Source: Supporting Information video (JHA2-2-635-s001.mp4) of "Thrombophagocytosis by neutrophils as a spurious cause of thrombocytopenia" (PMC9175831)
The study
The authors describe a 35-year-old pregnant woman with uncontrolled hypertension at 38 weeks' gestation. A routine automated blood count on an EDTA sample gave a low platelet count (42 × 10^9/L) and a neutrophil count of 11.6 × 10^9/L. They use blood smears, a repeat sample and live microscopy to look into the platelet count.

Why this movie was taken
To watch living blood cells rather than a fixed, stained smear. Whole blood from a K2-EDTA tube was diluted with 0.9% saline and examined as a wet preparation under the microscope. There is a single view; no stain or fluorescent marker is described, so colours report no specific label. The paper says that neutrophils and platelets are seen in the video, but the frames carry no labels. Objective, scale, frame interval and total real time are not given. Many frames are duplicates (2212 frames).

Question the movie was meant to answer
How do the neutrophils and platelets in this EDTA-anticoagulated blood behave over time?

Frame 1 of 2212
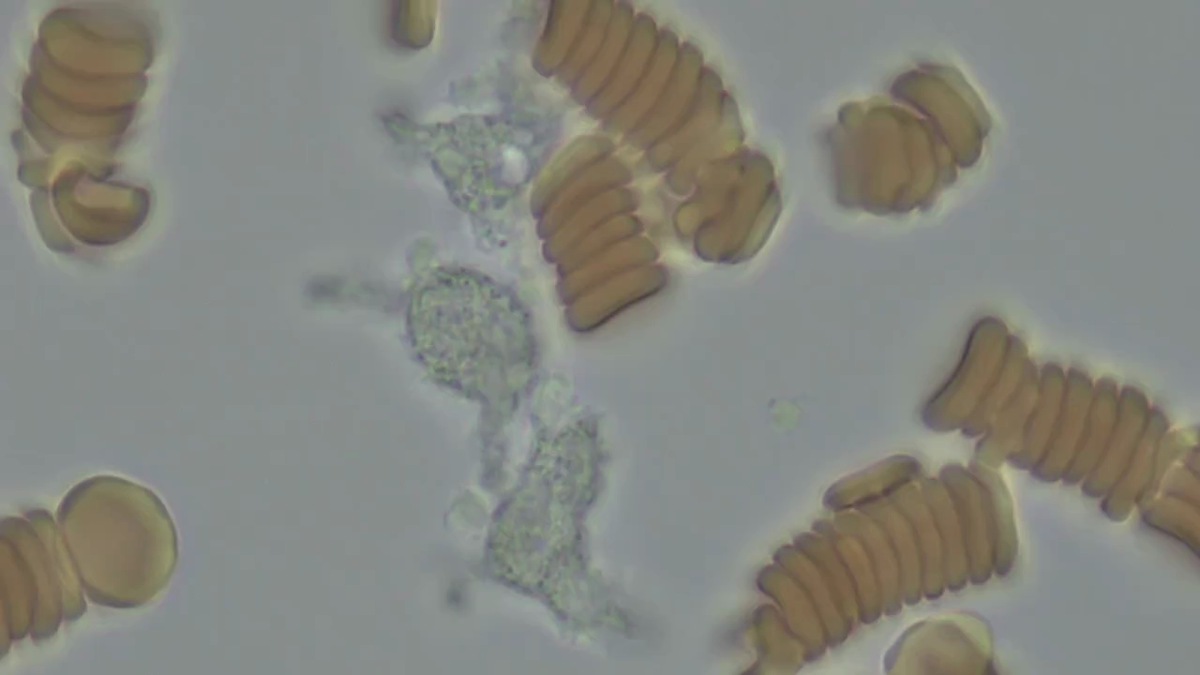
This is living whole blood outside the body, in which EDTA has chelated calcium to stop clotting. Three granular, haemoglobin-free cells lie in a chain, most likely neutrophils. Neutrophils normally crawl by pushing out actin-rich lamellipodia and retracting a contractile rear, and they can still move with little external calcium. Platelets, small anucleate fragments, should circulate singly. In some people's EDTA blood, however, antibodies probably bind platelet surface sites exposed by calcium loss, so platelets clump, ring neutrophils (satellitism) or are even engulfed by them (PMC12067165), and a counter misses them. The movie can show whether platelets stick to, or enter, these neutrophils.

The neutrophils already look active: the middle cell has a rounded, granule-packed body with thin processes, one reaching toward the lower cell, while the upper and lower cells are drawn out and irregular. The upper cell holds a clear oval space, probably a vacuole. Pale, small rounded bodies sit at the cells' margins and a darker one lies just behind the lower cell, out of focus; they are probably platelets, though blebs or pieces of neutrophil membrane could look similar. Another small pale body lies free in the plasma. One still cannot show whether the processes are advancing, trailing or tethered.

The red cells stack face to face as rouleaux, as the close-up shows. Plasma proteins such as fibrinogen, which rises in pregnancy, promote this stacking, and it persists here despite saline dilution.

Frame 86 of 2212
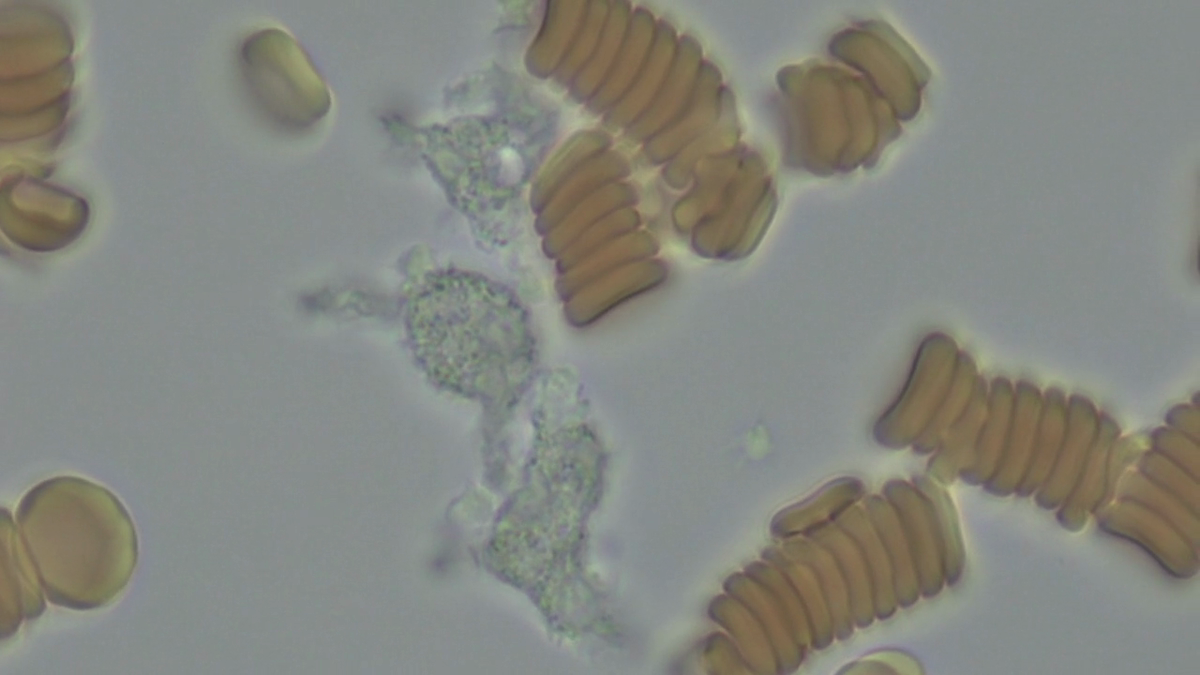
The neutrophils are holding on to the glass while the plasma flows past them. Most red cells and rouleaux drift the same general way, at different speeds, and a single red cell passes fastest, yet all three neutrophil bodies keep their places. That points to adhesion, probably through integrins, although these can also need divalent cations that EDTA removes. The rouleaux beside the upper neutrophil barely shift, so they are probably caught on it or on the glass.

The free pale body drifts too and changes outline, fitting an unattached platelet that is tumbling or irregular. The pale bodies on the neutrophils stay put against this flow, so they are attached or part of the cell. The darker body behind the lower neutrophil is different: it swings about a third of a red-cell diameter toward that cell's flank, partly against the drift. It may be a platelet already held on a thin strand or one just reaching the cell; the contact itself is out of focus.

Neutrophil shape changes little. The pale lobe on top of the lower cell broadens and the body at its side loses its round edge, perhaps slow membrane spreading or platelet shape change. The middle cell's side process points downstream, so it could be a passive tether rather than a crawling front.

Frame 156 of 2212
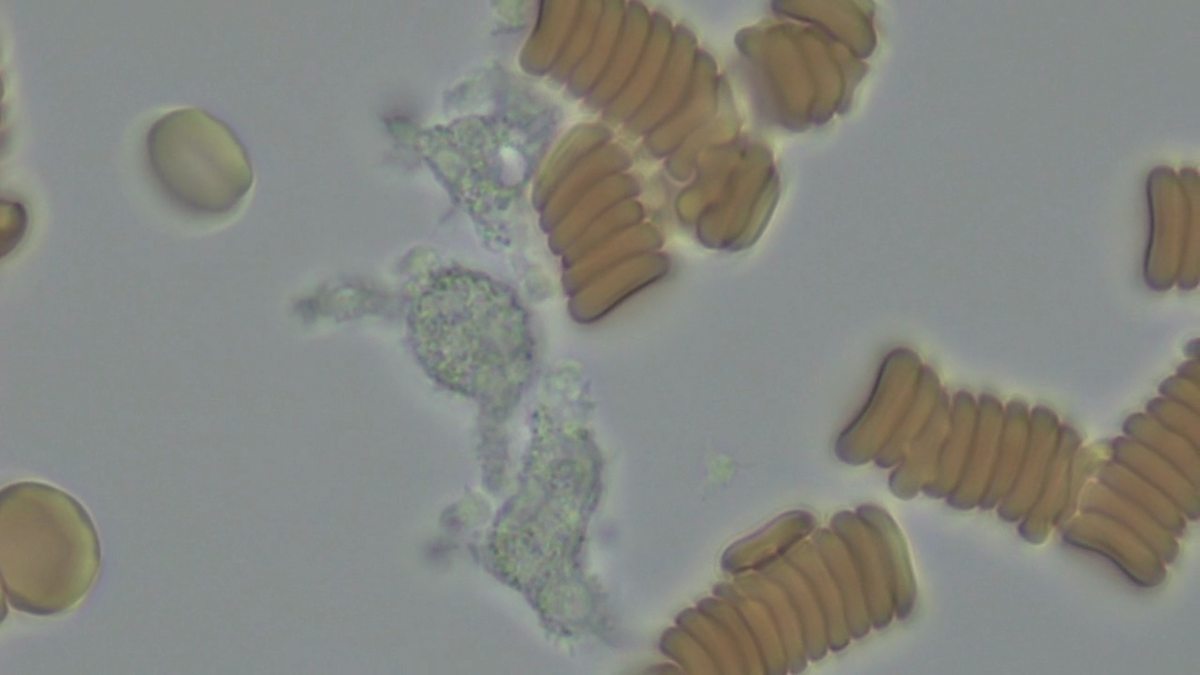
The lower neutrophil is remodelling slowly while staying anchored. Its granular cytoplasm now reaches farther into the pale lobe facing the middle cell, and its body is a more even column. In crawling neutrophils, granules follow an actin-rich, granule-poor front, so this may be cytoplasm filling a protrusion, though the change is small and the cell has not moved forward. The upper and middle cells hold position, and the middle cell's side process still points downstream.

The darker body behind the lower neutrophil finishes its swing and comes to rest beside the rear, and a second dark body comes into focus on the outer side of the pale flank body. Stopping there while unattached cells drift past means that the first body is held. A platelet being captured and an already tethered one settling would look alike here, because it was close to the cell from the start. The free, probable platelet drifts with the plasma toward this cell and looks spiky, perhaps with filopodia from activation, but it has not touched it.

Two drifting rouleaux that almost touched now have a clear gap, while another junction stretches but holds, as expected for weak, reversible protein-mediated stacking. A single red cell turns more face-on as it passes, carried passively.

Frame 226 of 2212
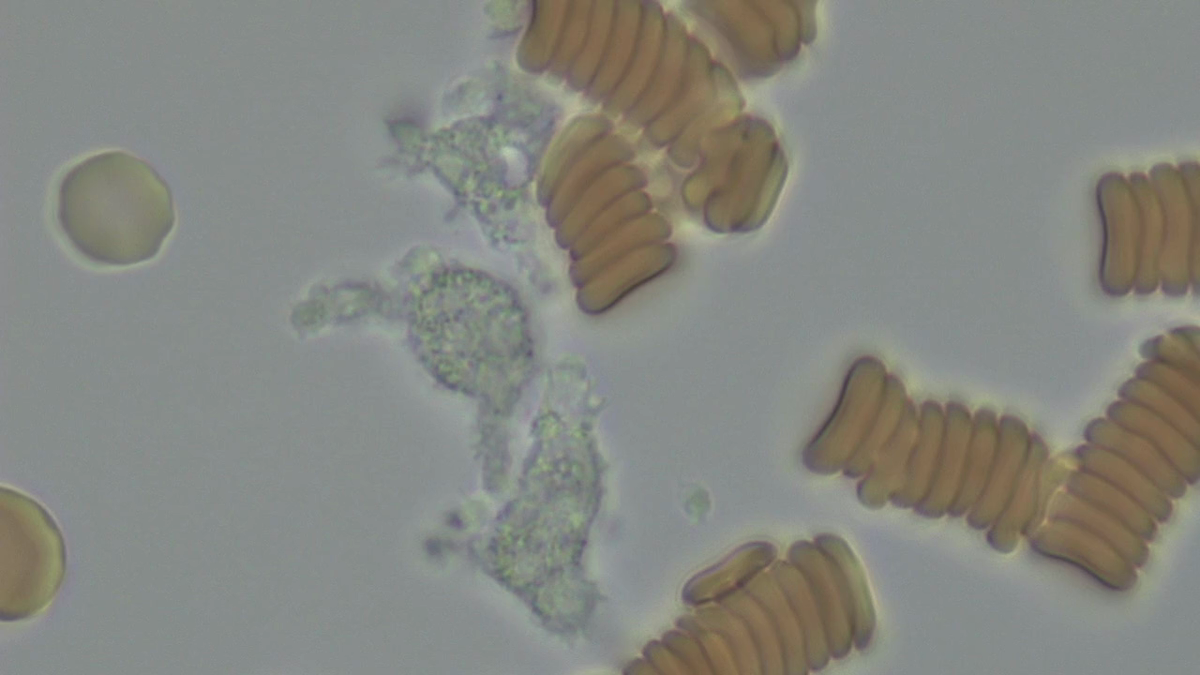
The neutrophils keep their grip while the plasma carries the unattached cells past, so adhesion still dominates over crawling. None of the three bodies has shifted. The lower neutrophil's rear is tidying up, though: the short trailing process that pointed away from the cell thins and is drawn in, leaving a blunt rear fringed with fine spikes, which fits actomyosin retraction. Its pale front lobe stays clear of most granules, with no clear advance since the last note.

The dark body that came to rest beside this rear is now joined to it by a short granular stalk, so it is tethered, either a platelet held on a strand or a bud of the neutrophil itself. The rounded end of the middle cell's side process is easier to see, but the process has not lengthened; it could be a swollen membrane tip or an attached platelet.

The free, probable platelet has drifted closer to the lower neutrophil and now looks compact and smoother. That weakens my suggestion of activation filopodia: a tumbling platelet, or one changing focus, explains the reversal better. It still has a clear gap to the cell, so no capture of it is shown. The single red cell turns fully face-on as it drifts. The angled rouleaux travel together with their junction intact, so their weak intercellular attachment withstands this gentle flow.

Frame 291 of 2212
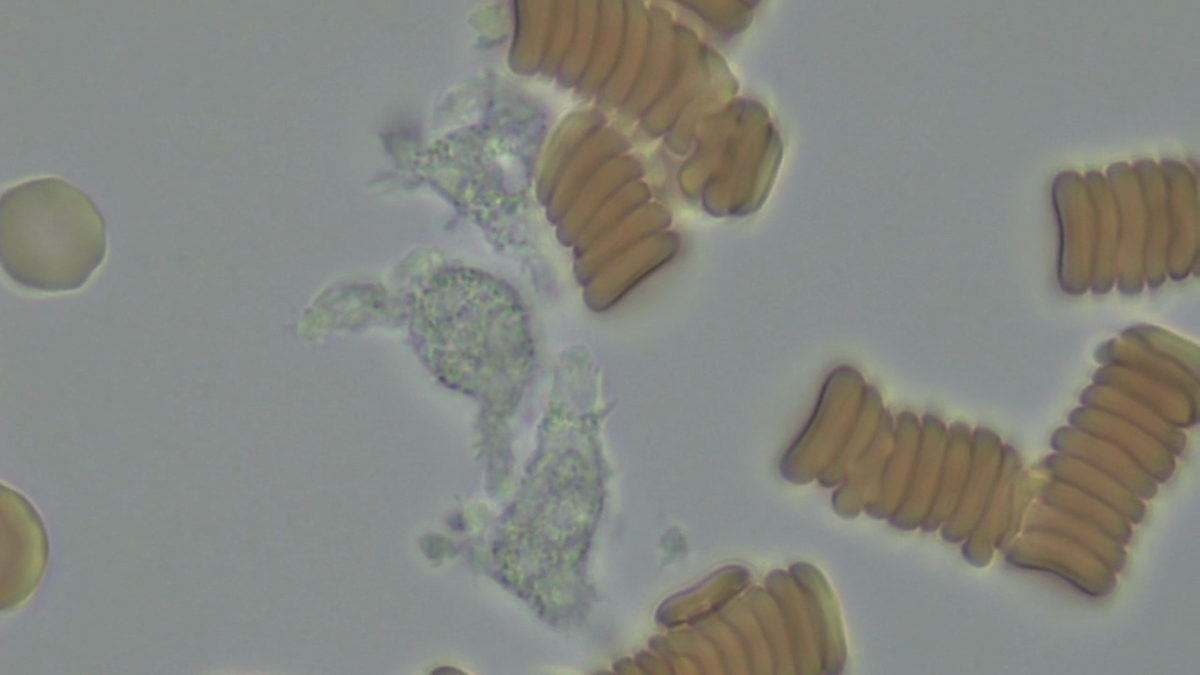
The lower neutrophil is remodelling actively while still anchored. Its granule-poor lobe reaches slightly farther toward the middle cell, and the opposite end loses its distinct bulge and blends into the body. Extension at one end with retraction at the other would fit actin-driven protrusion and actomyosin contraction, but the shift is too small to call crawling.

The middle cell's side process changes more clearly: its narrow, granular stalk broadens into a flattened leaf, and the rounded tip becomes tapered while its reach stays about the same. I had considered a passive tether, but widening in place fits cytoplasm or membrane spreading within a living protrusion better. An attached platelet changing shape at the tip remains possible.

The pale bodies beside the lower neutrophil remain attached. The free, probable platelet drifts slightly closer but also along the cell's flank, looking angular again, which still fits tumbling. It makes no contact, so capture is still not shown. The angled rouleaux drift together, their junction intact.

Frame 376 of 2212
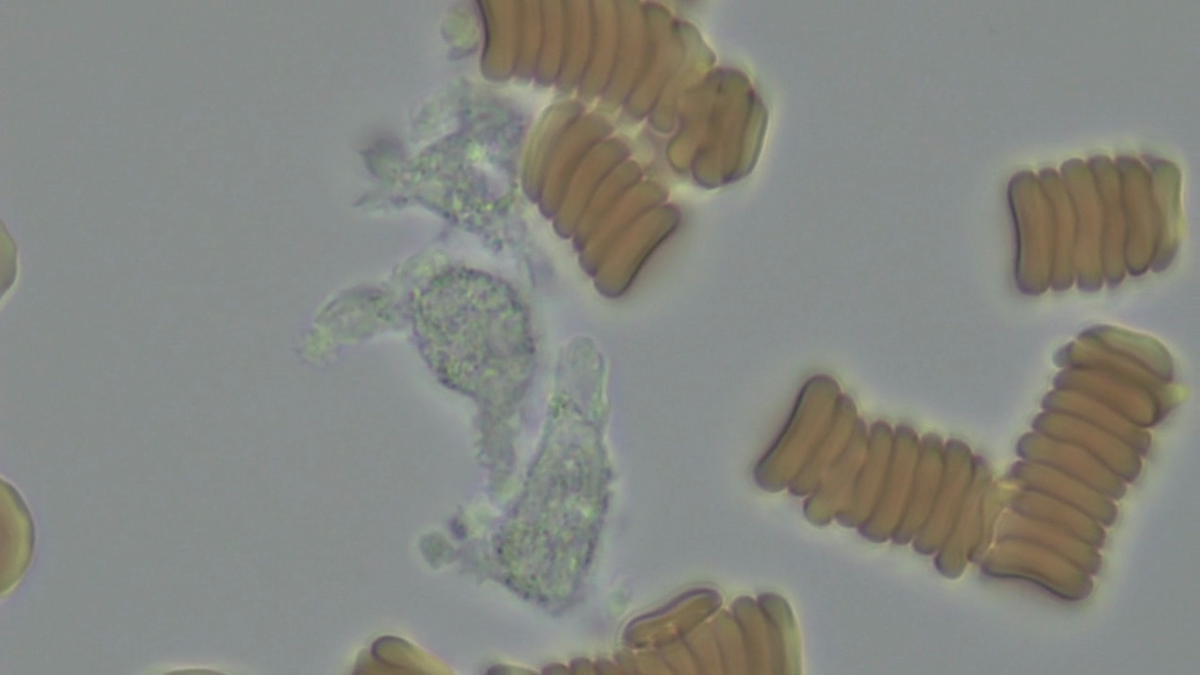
The upper neutrophil is losing its hold. Its whole body creeps downstream together with the neighbouring rouleaux, which also swing slightly, while the middle neutrophil stays in place. Moving together supports the earlier idea that these red cells are caught on it, so their drag is probably making its weak adhesions slip or peel; crawling in the same direction is less likely but not excluded.

The lower neutrophil makes its clearest shift so far: its granule-poor lobe becomes smoother and fuller and reaches slightly farther, while the opposite end rounds up and draws in. This goes against the downstream drift, so it fits actin-driven protrusion with rear contraction, though the step is small.

The middle cell's side process stays broad, its tip slightly drawn back.

The free, probable platelet slides past the lower cell's rear, very close and fainter, perhaps out of focus. Capture is still not shown, while the pale bodies at that cell's side remain attached.

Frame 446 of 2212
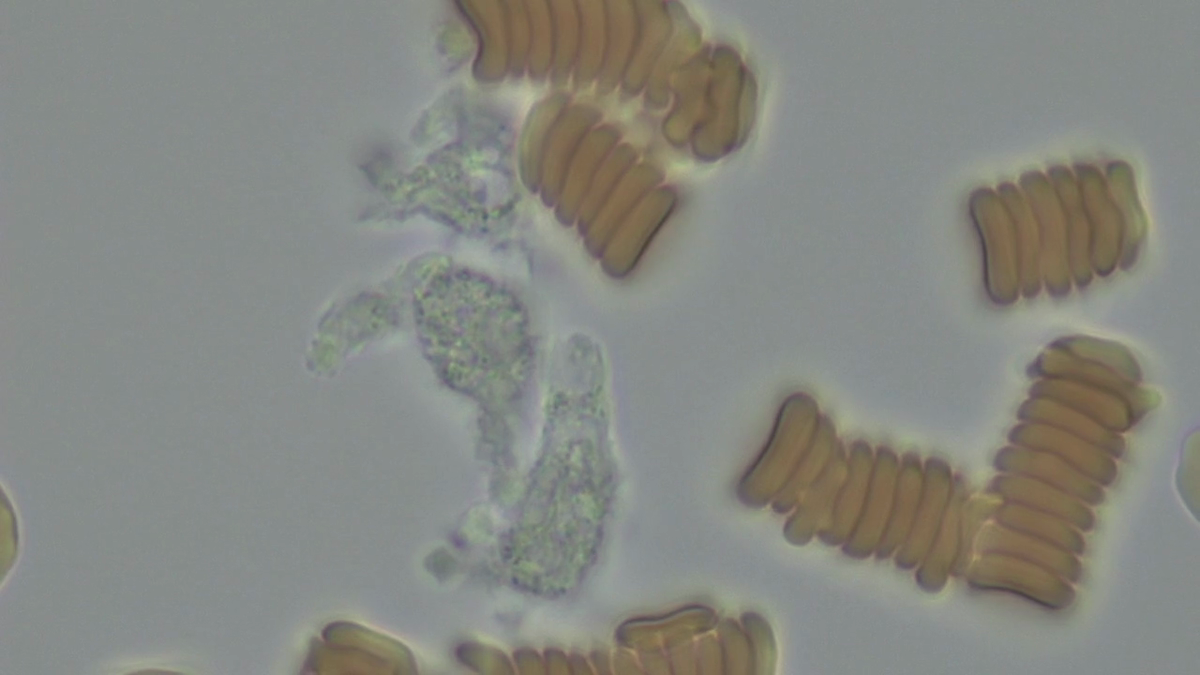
The lower neutrophil is pulling its rear forward while its front barely advances. Its granular cytoplasm reaches farther into the pale lobe and the rounded rear draws up, while the lobe's tip stays nearly where it was. That fits actomyosin contraction pushing cytoplasm forward, and supports active remodelling, but the cell still has not crawled away.

The upper neutrophil gives way a little more early in this interval, shifting slightly toward the middle cell, and then holds while the neighbouring rouleaux swing and shift beside it. Its hold is therefore weak and intermittent, and the red cells are probably only loosely caught there, because they now move without it.

The middle cell's side process draws back slightly, its end rounding and its neck thinning. Its granules sit mainly in the outer part, which fits a cytoplasm-filled extension better than a lone platelet.

The free, probable platelet drifts past the lower cell's rear, now faint, without being captured. Close passage alone is therefore not enough here, though it may lie at another depth. The bodies at that cell's side remain attached.

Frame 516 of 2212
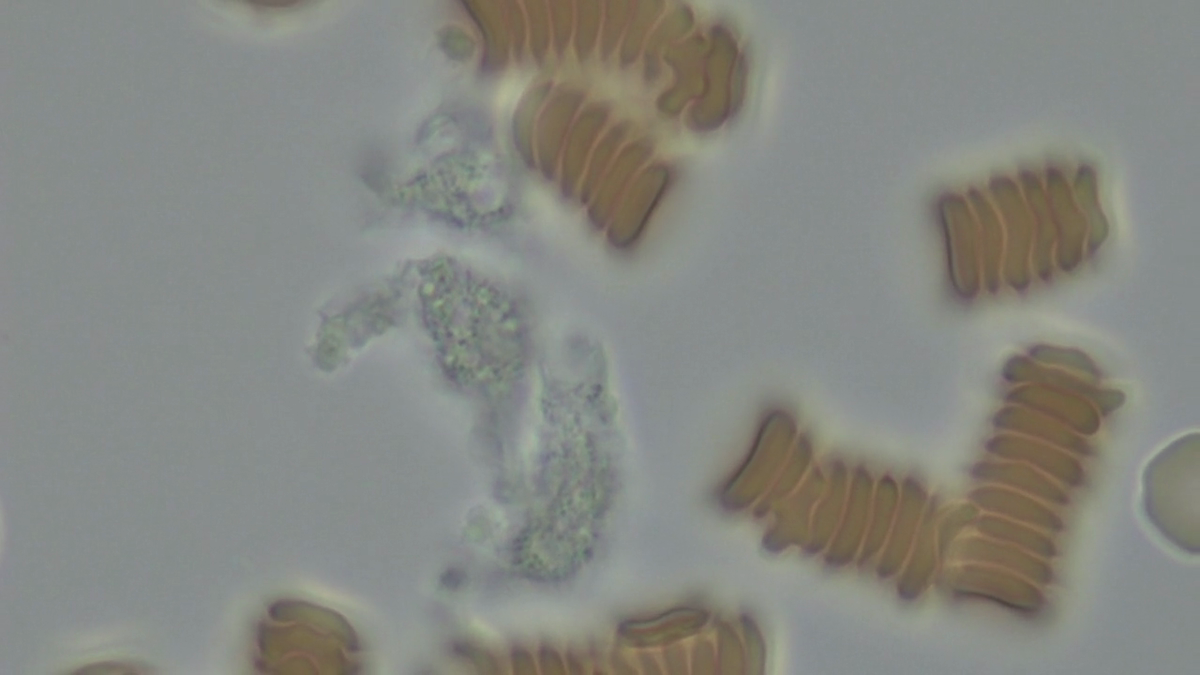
The neutrophils stay anchored, and the clearest change around them is in the attached small bodies. The outer one beside the lower neutrophil's rear shifts gradually away from its paler neighbour and slightly toward the cell, against the plasma drift. It is therefore not simply being carried; its strand or the rearranging cell rear probably repositions it. The small dark body between the two fades as focus shifts across the whole field, so its disappearance is not a loss, and the outer and paler bodies look more clearly separate partly for that reason. They are consistent with attached platelets, though membrane blebs are not excluded. No new body joins them.

The lower neutrophil's rear draws up only slightly, a modest continuation of its earlier retraction. Its front lobe fades with the same focus shift, so this cannot be read as the lobe collapsing. The middle cell's side process keeps its reach and granular content.

Beside the upper neutrophil, the angled rouleau swings again while the cell holds its place, supporting loose red-cell contact. The unattached rouleaux drift on, and the right-angled pair stays joined.

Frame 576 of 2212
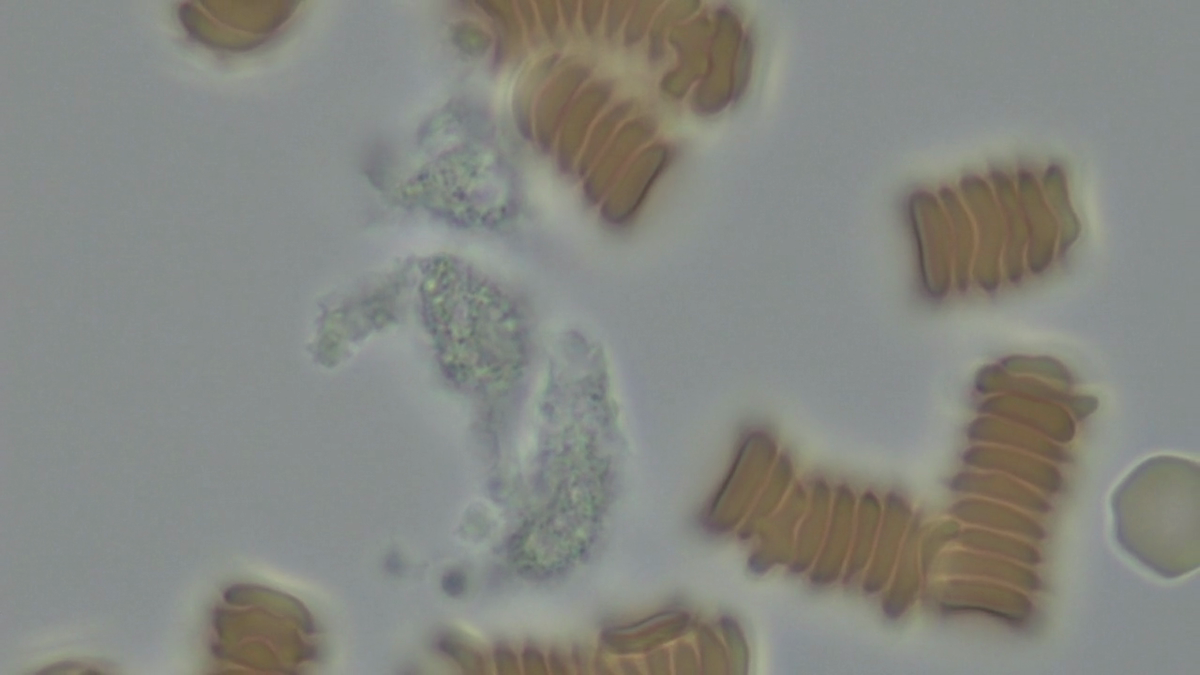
The lower neutrophil is filling its front protrusion with granular cytoplasm while its grip holds. The rounded, mostly clear lobe narrows into a tapered end with granules reaching almost to its tip, so the lobe's earlier fading was not collapse. Because the tip advances very little and the rear hardly moves, this looks like cytoplasm flowing into an existing extension, probably pushed by cortical actomyosin contraction, rather than crawling. Slightly altered focus may exaggerate the granules.

The free, probable platelet comes out on the far side of this cell's rear. Its path is nearly continuous: it faded as it passed behind the rear, and a body now reappears next to the outer attached body and moves off downstream. It passes within about a red-cell diameter of the attached bodies and is not held, whereas they remain, so attachment is selective or depends on depth and real contact.

The middle neutrophil keeps its side process, and the upper cell stays put as its neighbouring rouleau shifts slightly. The right-angled rouleaux drift on, still joined.

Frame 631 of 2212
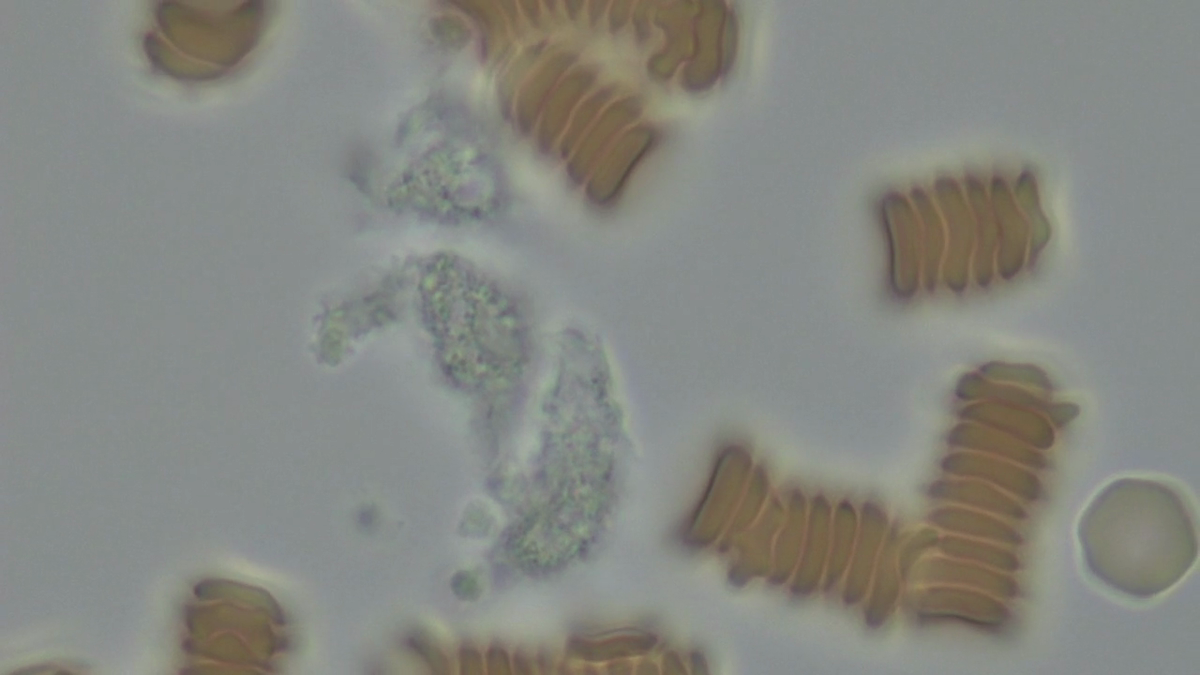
The upper neutrophil is on the move again. Its body, and the pale material at its margin, travel gradually about a sixth of a red-cell diameter downstream with the neighbouring rouleaux, while the middle cell just below it holds its place. This shared movement supports the idea that the red cells tug on a weak, intermittent grip, although crawling in the same direction is not excluded.

The outer small body beside the lower neutrophil's rear moves closer to the cell, against the drift, and looks paler, partly from focus. A faint strand seems to join it to the cell, which fits a short membrane tether drawing it in, whether it is a platelet or a bleb. Its paler neighbour stays put. The free small body drifts off past the cell, so it was not captured.

The lower neutrophil broadens slightly with its front tip almost fixed: remodelling, not crawling. The middle cell's side process is unchanged.

